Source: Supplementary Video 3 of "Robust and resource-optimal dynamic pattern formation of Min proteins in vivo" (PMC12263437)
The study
The authors engineer Escherichia coli (MG1655 background) so that expression of minCD and minE can be tuned, then follow MinD by time-lapse fluorescence microscopy at different protein levels and growth rates. MinD binds the inner membrane in its ATP form; MinE stimulates its release.

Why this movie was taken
It is an example from the work on cells much longer than normal, used to look at MinD dynamics separately from the effect of short cell length. Green is MinD fused at its N-terminus to the fluorescent protein msfGFP. Right: the time-lapse of one elongated cell. Left: a still green strip with two arrowheads and printed labels, apparently a kymograph of this cell (axes not marked). The strain, inducer levels and whether cephalexin was used to block division are not stated for this movie. Cells are on agarose pads, normally at 37 °C, imaged every 2 s; the printed clock runs from 00:00 to 03:00 (min:s). Scale bar 9 µm.

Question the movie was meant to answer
How is the MinD signal distributed along a single elongated cell, and how does it behave over time?

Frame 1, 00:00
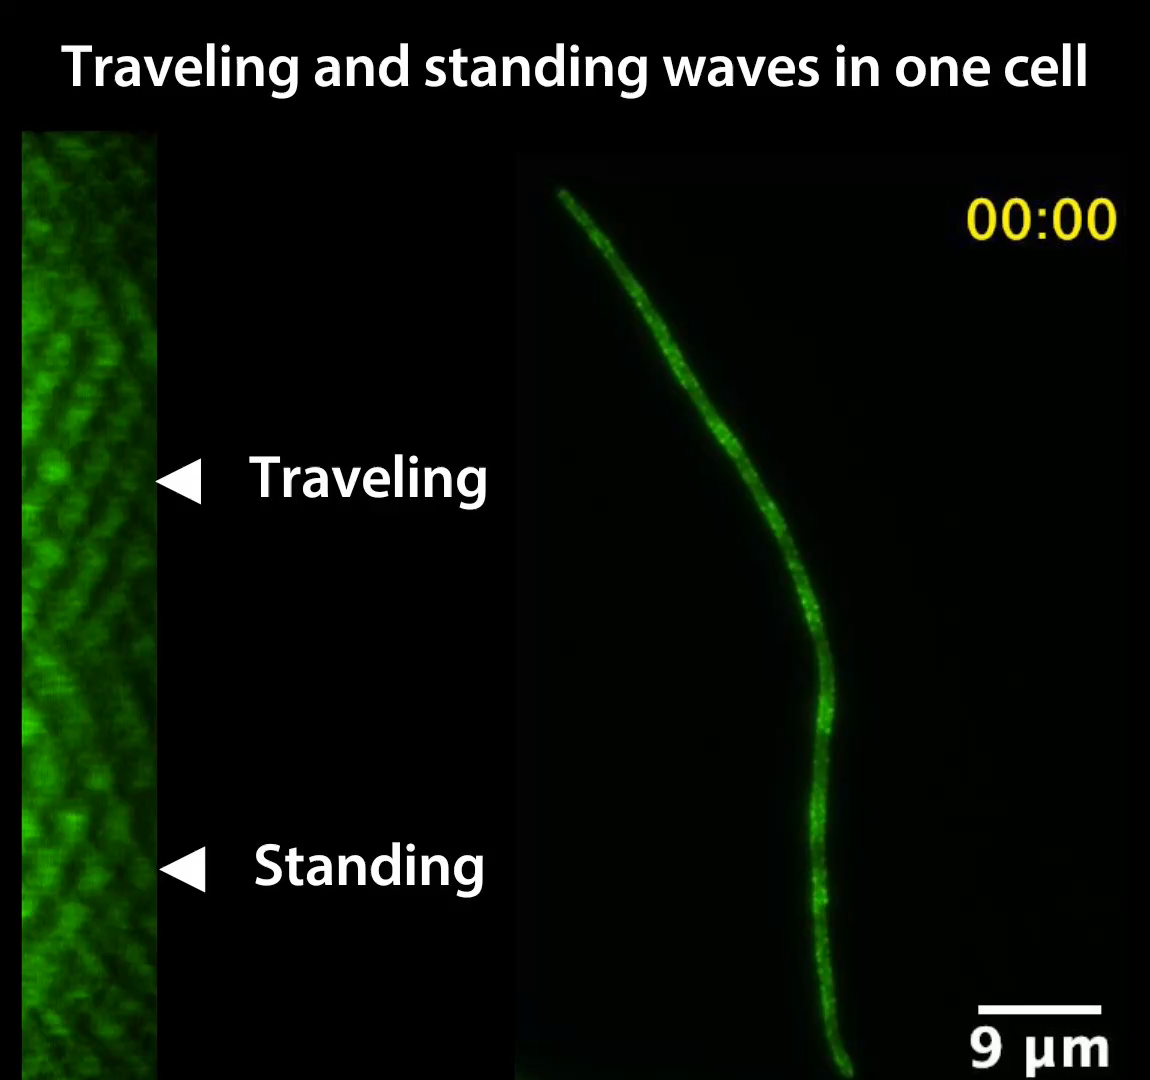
This filamentous *E. coli* has grown to roughly 70 µm, many times the usual few micrometres, without visible constrictions. Its Min system is a reaction-diffusion circuit. MinD-ATP binds the inner membrane cooperatively and recruits MinE, which triggers ATP hydrolysis and sends MinD back to the cytoplasm. There MinD must exchange nucleotide before it can rebind, often some distance away. In normal cells this cycle drives pole-to-pole oscillation, and MinC riding on MinD keeps FtsZ rings away from the poles. A filament is much longer than one wavelength, so its poles no longer dictate the pattern. The movie asks whether MinD zones then alternate in place (standing waves) or migrate along the membrane (traveling waves).

At this moment msfGFP-MinD is spread along the whole filament, but unevenly. Richer segments, probably membrane-bound MinD, recur about every 7 µm through the middle of the cell, separated by dimmer stretches that still hold signal. Depletion is therefore partial, with cytoplasmic or residual membrane MinD between zones. Fine puncta overlie these zones; they could be small MinD clusters or image noise. One frame cannot show motion, but the authors' strip, if a kymograph, has slanted bands near "Traveling" and more checkered ones near "Standing", suggesting both modes coexist.

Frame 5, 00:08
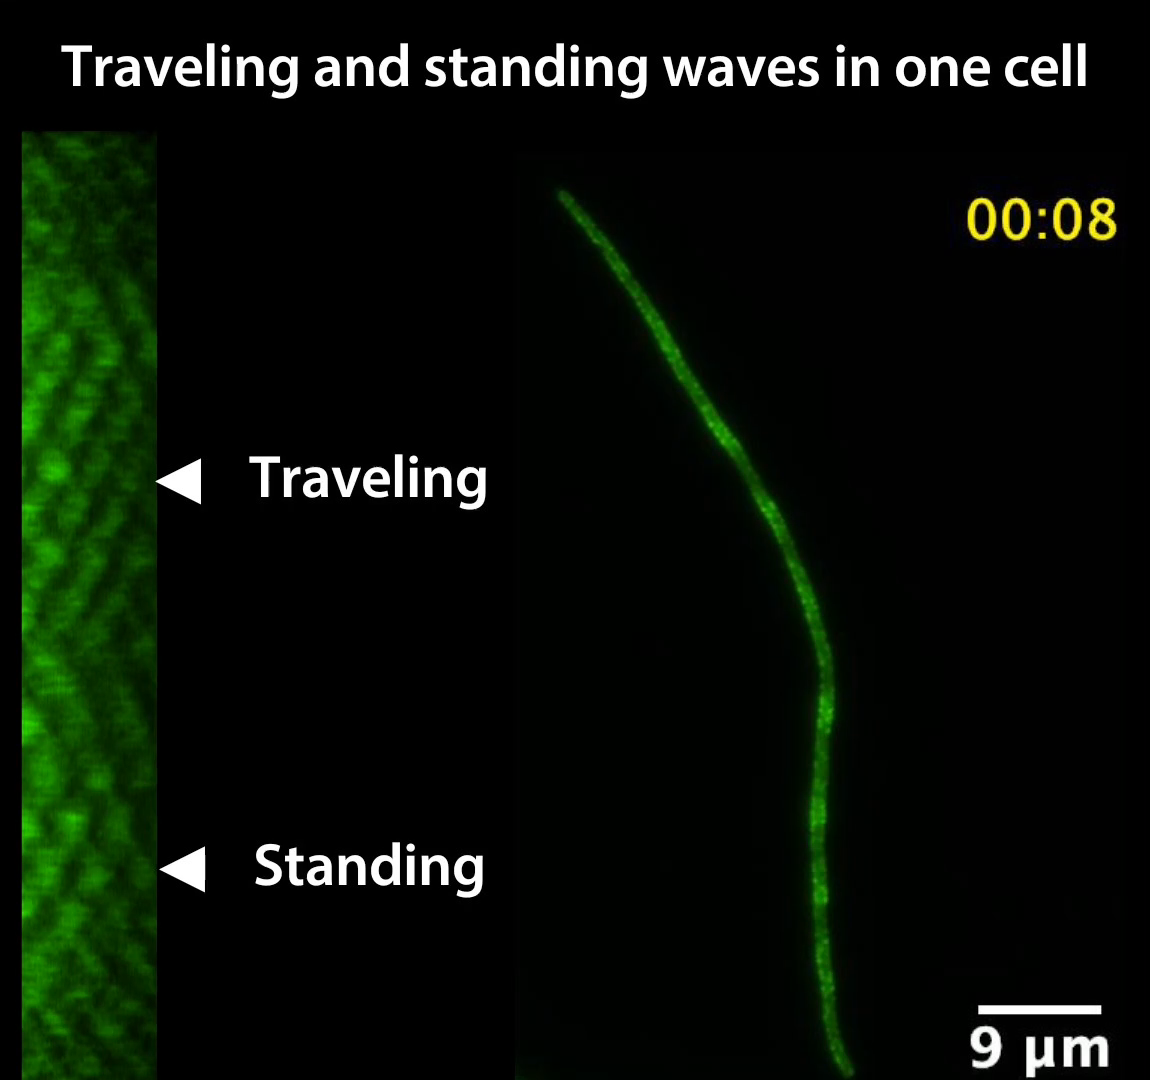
The Min system is deepening and beginning to reshuffle its zones, but none has clearly started to travel. Between the two central upper zones, the membrane lost about a third of its MinD relative to the cell average, so that gap became clearer. The next zone toward the bend weakened slightly while the gap beyond it gained MinD. Zone centres moved by no more than about 0.4 µm in 8 s, and the zones below the bend moved about as little, so no speed or direction can be read yet.

A zone would not need to slide along the membrane to travel. Probably MinE strips MinD from one flank while MinD-ATP binds at the other, so a zone could advance by exchange through the cytoplasm. Loss from one segment as a neighbouring gap gains would also begin a standing wave's swap, so both modes remain open. Even the gaps retain MinD, so turnover remains partial.

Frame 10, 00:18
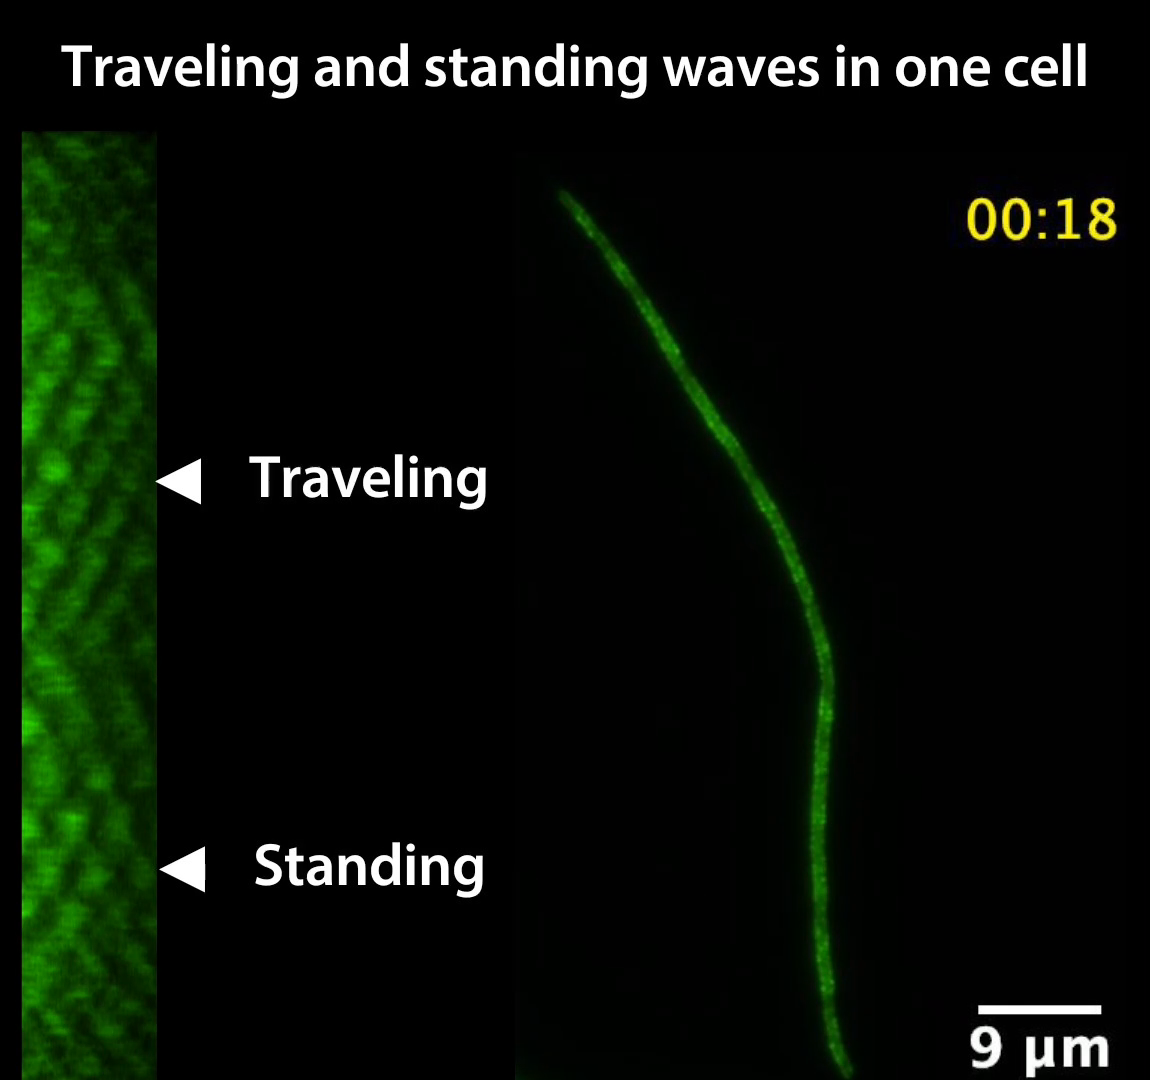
MinD is redistributing from its zones into the gaps, and the two parts of the filament do so unequally. Below the bend the zones faded in place and the contrast between zones and gaps fell by more than half, so that stretch is passing through a nearly even phase. Above the bend roughly two thirds of the contrast remains: the leading strong zone drifted about 1.5 µm toward the upper pole, while the gap behind it stayed depleted. Closer to the bend, a zone faded and MinD built up about 2.5 µm nearer the upper pole, as well as in the gap on its other side. Probably MinE is releasing MinD from the rich membrane while MinD-ATP, recharged in the cytoplasm, binds the stretches between. Fading zones alongside brightening gaps argue against simple bleaching or loss of focus.

A pure traveling wave would keep its contrast as it moved, whereas a standing wave evens out before its peaks and troughs swap. The even phase below the bend therefore favours a standing component there; the partial fade and upward drift above it look more mixed. Whether new zones form in the former gaps will be the test.

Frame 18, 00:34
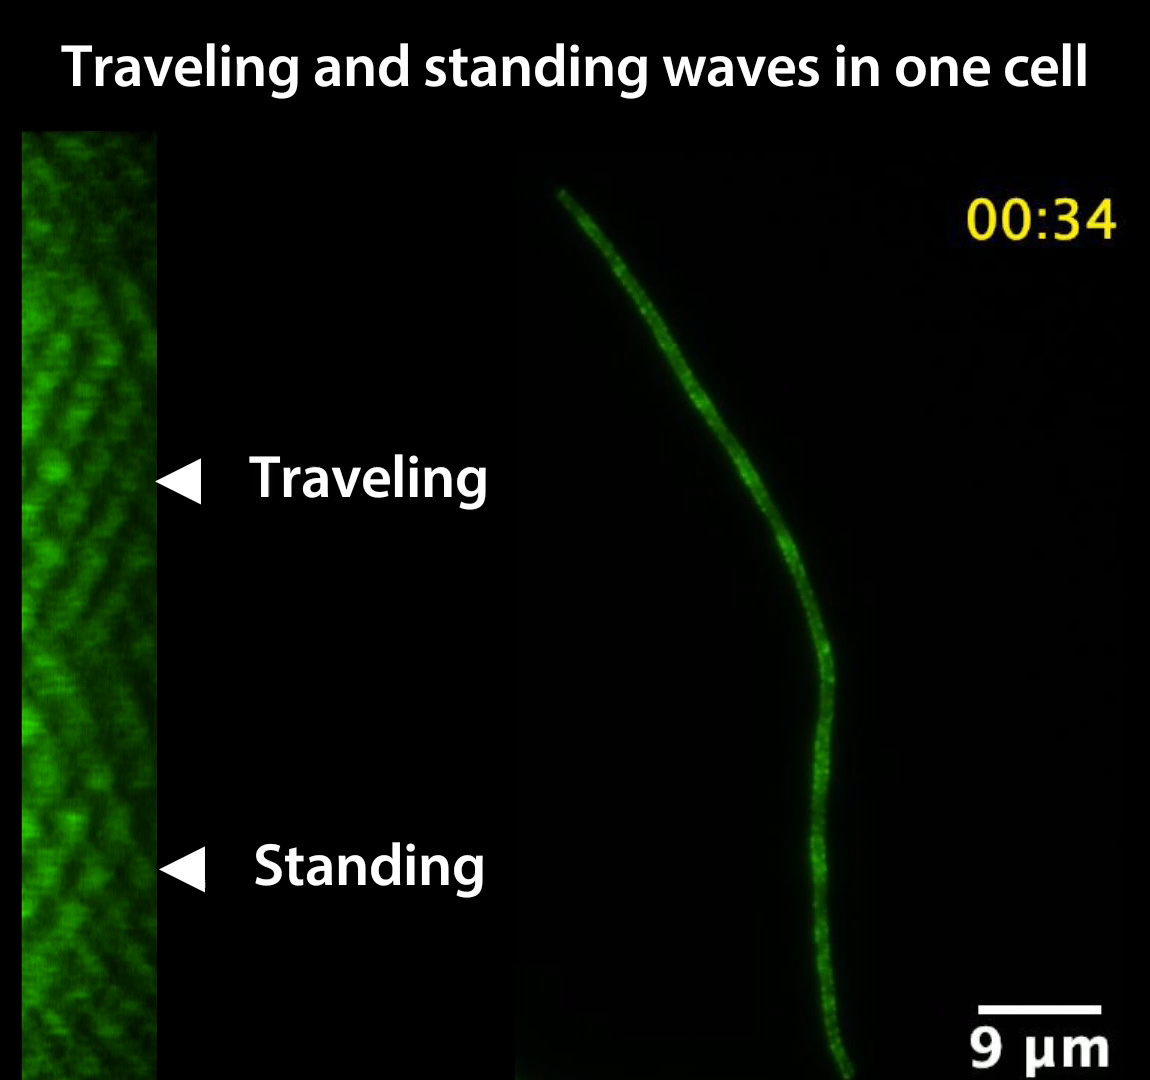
The Min system has rebuilt its zones largely in the former gaps, so the middle and lower filament have passed half a cycle. Below the bend the result is clear: the old peaks are now depleted and MinD has gathered midway between them, with little movement of the peaks in between. This is the exchange of peaks and troughs expected of a standing wave, although one swap is only a first indication. The strong zone at the bend likewise dimmed while MinD rose on both sides of it.

In the upper-middle stretch the same half-spacing shift went partly by upward steps. MinD appeared at intermediate positions 1–2 µm nearer the upper pole up to about 00:26, then sharpened at its new sites, so traveling and standing components seem mixed here. The zones stand roughly 6–8 µm apart, matching the earlier spacing. Such regular spacing is set internally, probably by how far released MinD diffuses before recharging with ATP and rebinding, so the circuit needs no pole or septum to position its zones.

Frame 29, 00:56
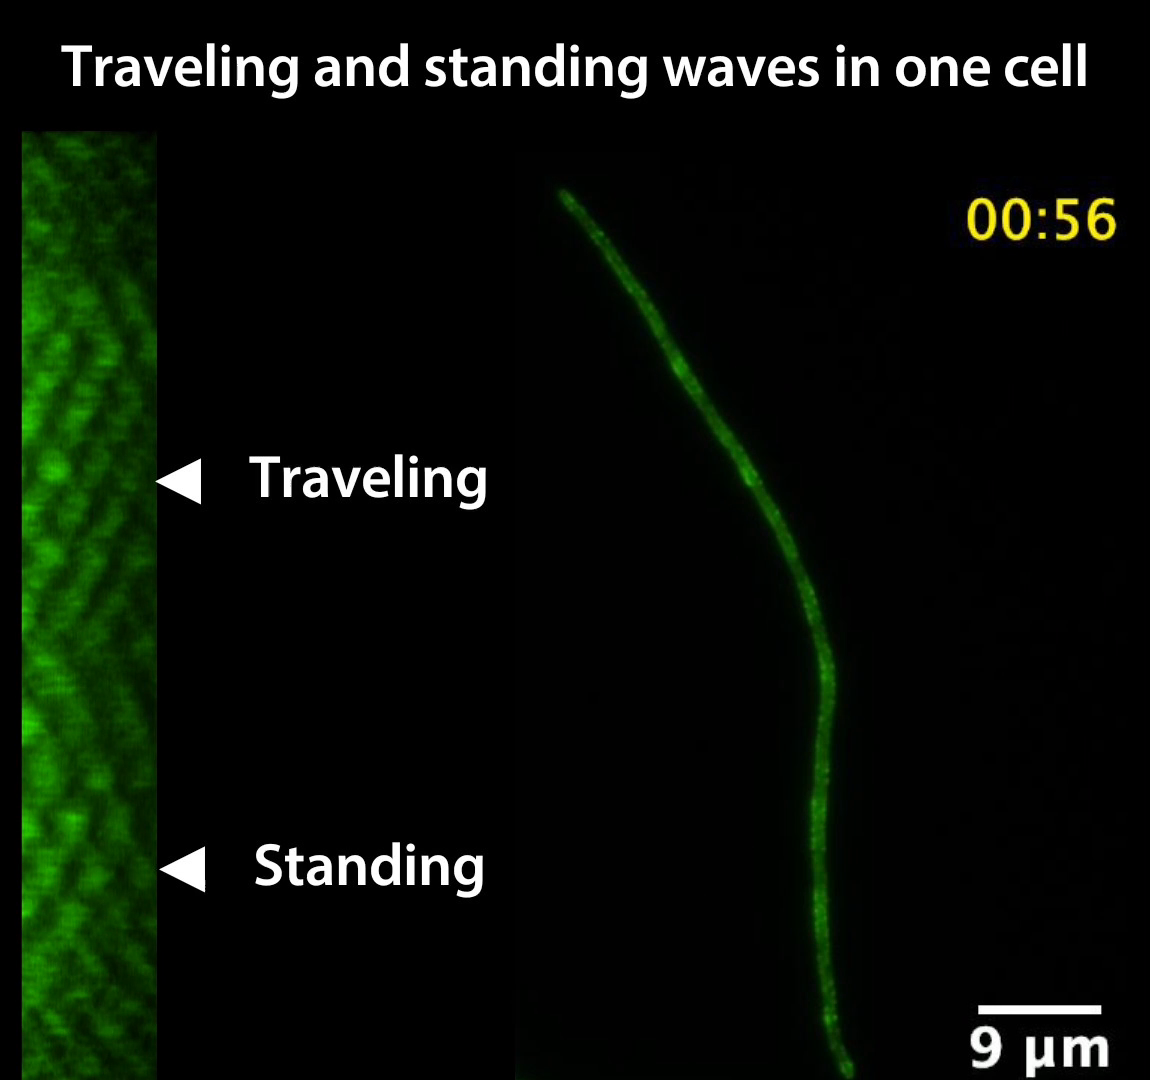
MinD waves now spread in both directions from a stretch just above the bend. A zone that formed there by 00:24 stayed together and moved about 1.5 µm toward the lower pole between 00:34 and 00:56, roughly 0.07 µm/s, heading into the bend. Above it, the pattern runs toward the upper pole in steps rather than as a smooth glide. The next zone up was strong at 00:34 and faded after about 00:44, while the one about 6 µm beyond it strengthened over 00:38–00:48 and held its place. A further zone gathered toward the pole from about 00:44, and by 00:56 another had formed below the faded one.

This staggered order fits a wave whose phase runs upward: MinE probably releases MinD from one segment as recharged MinD-ATP builds up on the next. The stationary zone suggests a standing component mixed in, or slow local release.

Below the bend, the two peaks faded in place to a nearly even phase by about 00:48. By 00:56 MinD had gathered about half a spacing away, in the former gaps, so this stretch swapped peaks and troughs a second time. MinD also rose at the lower pole.

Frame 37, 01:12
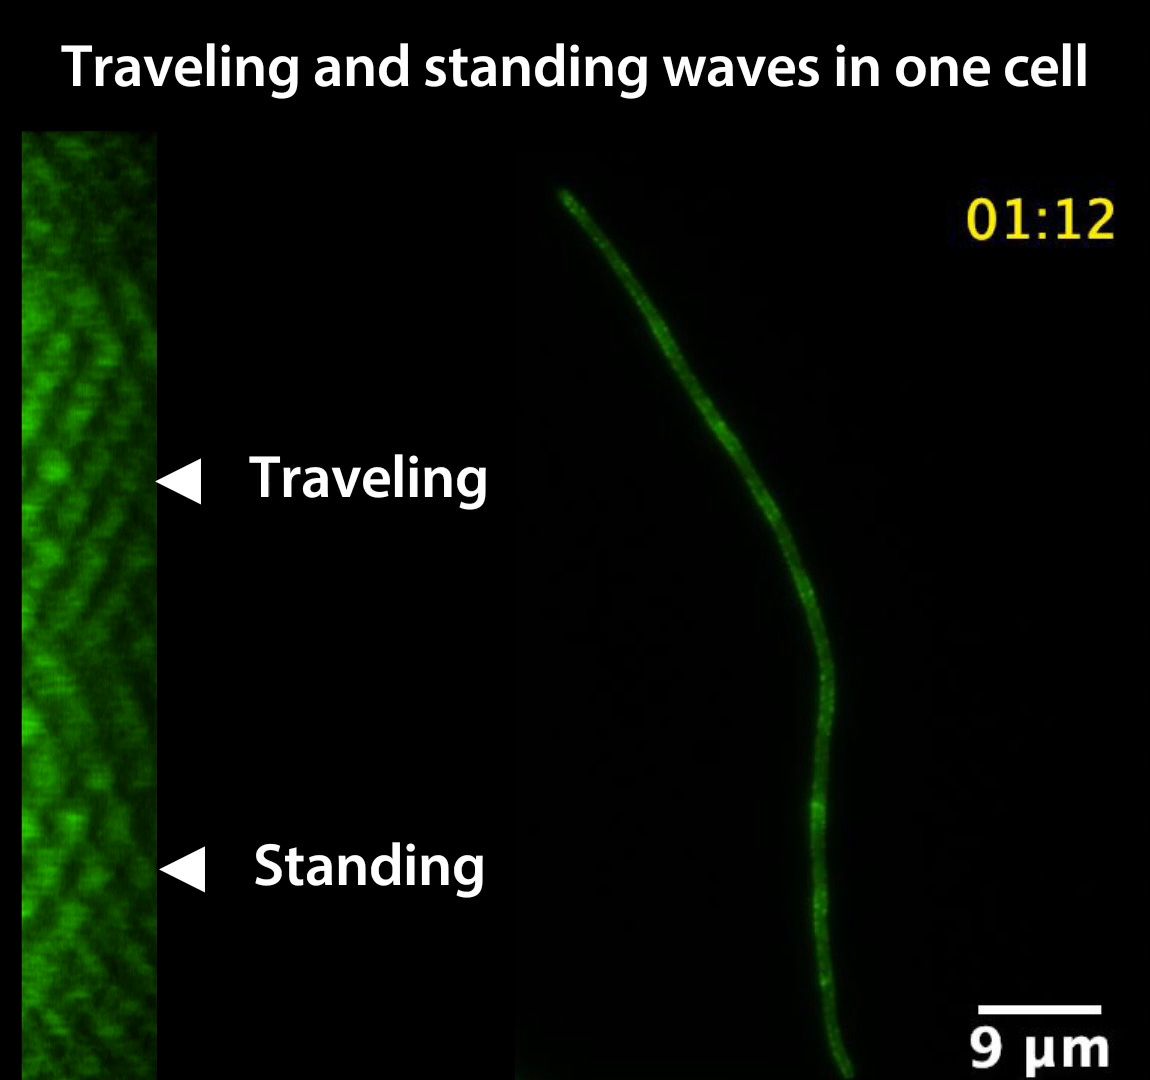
MinD is moving up the upper filament in a step-and-hold rhythm. At 00:58 the strong zone midway along this stretch stretched toward the upper pole. By about 01:04 MinD was concentrated about 3.5 µm further up, and it stayed close to there through 01:12. A second zone gathered below it, the next one up lies about 3 µm closer to the pole, and a zone nearer the bend glided up about 1 µm. The step looks fast, but counting the hold since 00:34 the strong zone has averaged only about 0.1 µm/s. Probably MinD-ATP recruits more MinD on the pole-facing flank while MinE clears the rear, though a step of about half the zone spacing could also be peak–trough exchange. The upper pole has filled with MinD over this interval too, to about the cell average.

The zone crossing the bend kept moving toward the lower pole and weakened. Beyond it, two MinD zones about 7 µm apart strengthened and held their positions, as expected for standing peaks. A zone about 5 µm from the lower pole faded, and a weak enrichment appeared a few micrometres further inward; the lower pole itself kept a modest amount of MinD.

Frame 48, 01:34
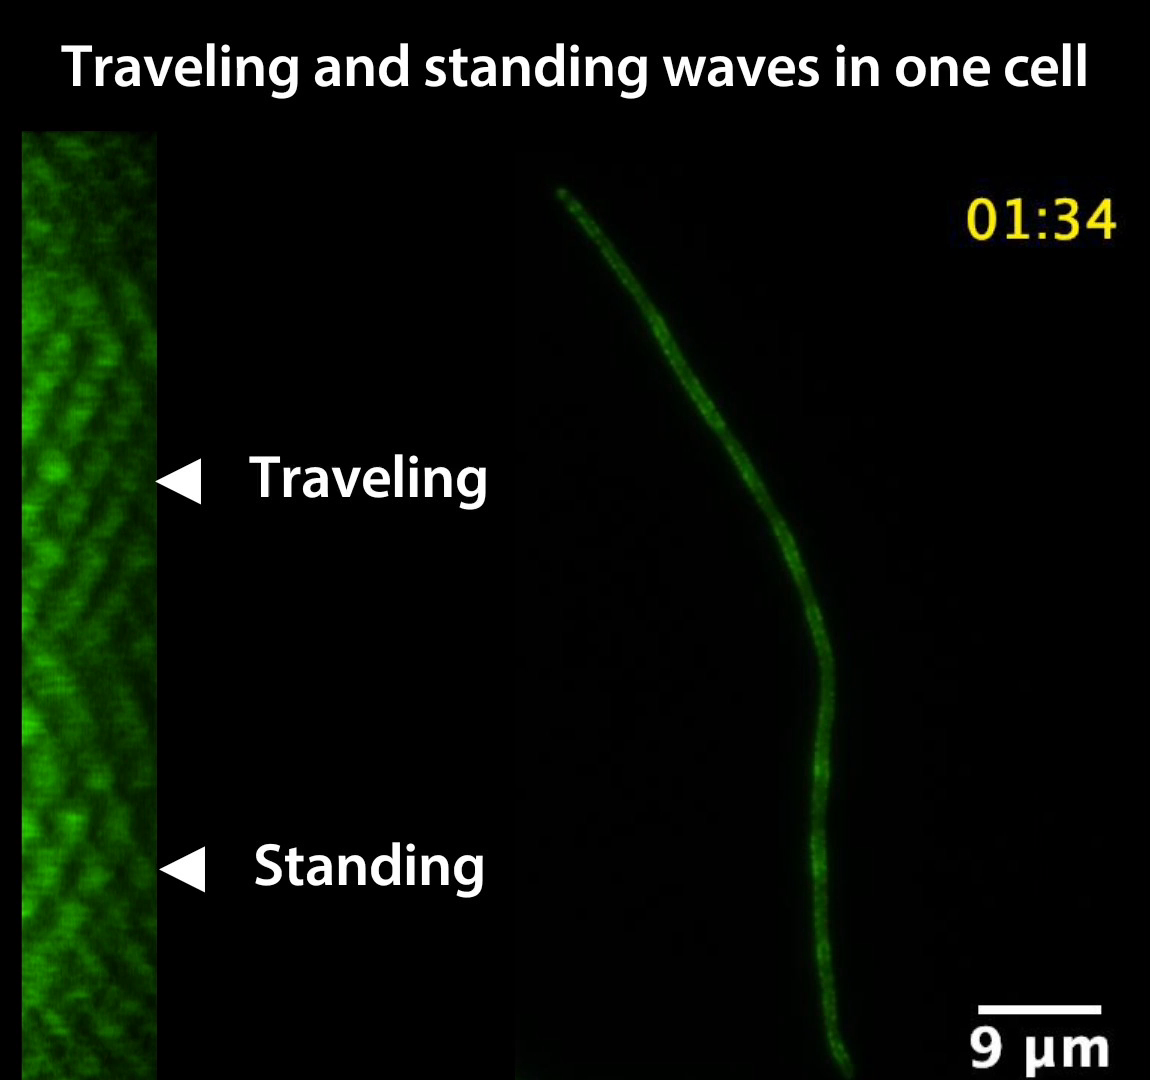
MinD has left most of its 01:12 zones, so both halves of the filament have moved on by roughly half a cycle, but by different routes. In the upper filament zones travel toward the upper pole. The clearest, midway between the strong zone and the bend, advanced about 2.5 µm without dissolving, at about 0.11 µm/s. The strong zone held with a slow creep of about 1 µm until about 01:24, then shifted another micrometre up as MinD spread along its pole-facing side and its peak weakened. The zone between these two crept upward until about 01:20 and dispersed.

The zone moving through the bend toward the lower pole faded there by about 01:28. Below it, the two standing peaks kept their places while they dimmed, leaving the stretch almost even at about 01:24. By 01:34 MinD sits about 3–4 µm to either side of the stronger old peak, 7 µm apart. Gain on both flanks after an even phase is peak–trough exchange: MinE probably strips the old zone, and the freed MinD recharges and binds membrane on both sides. Uniform travel by half a spacing would not pass through such an even phase, so this supports a standing wave.

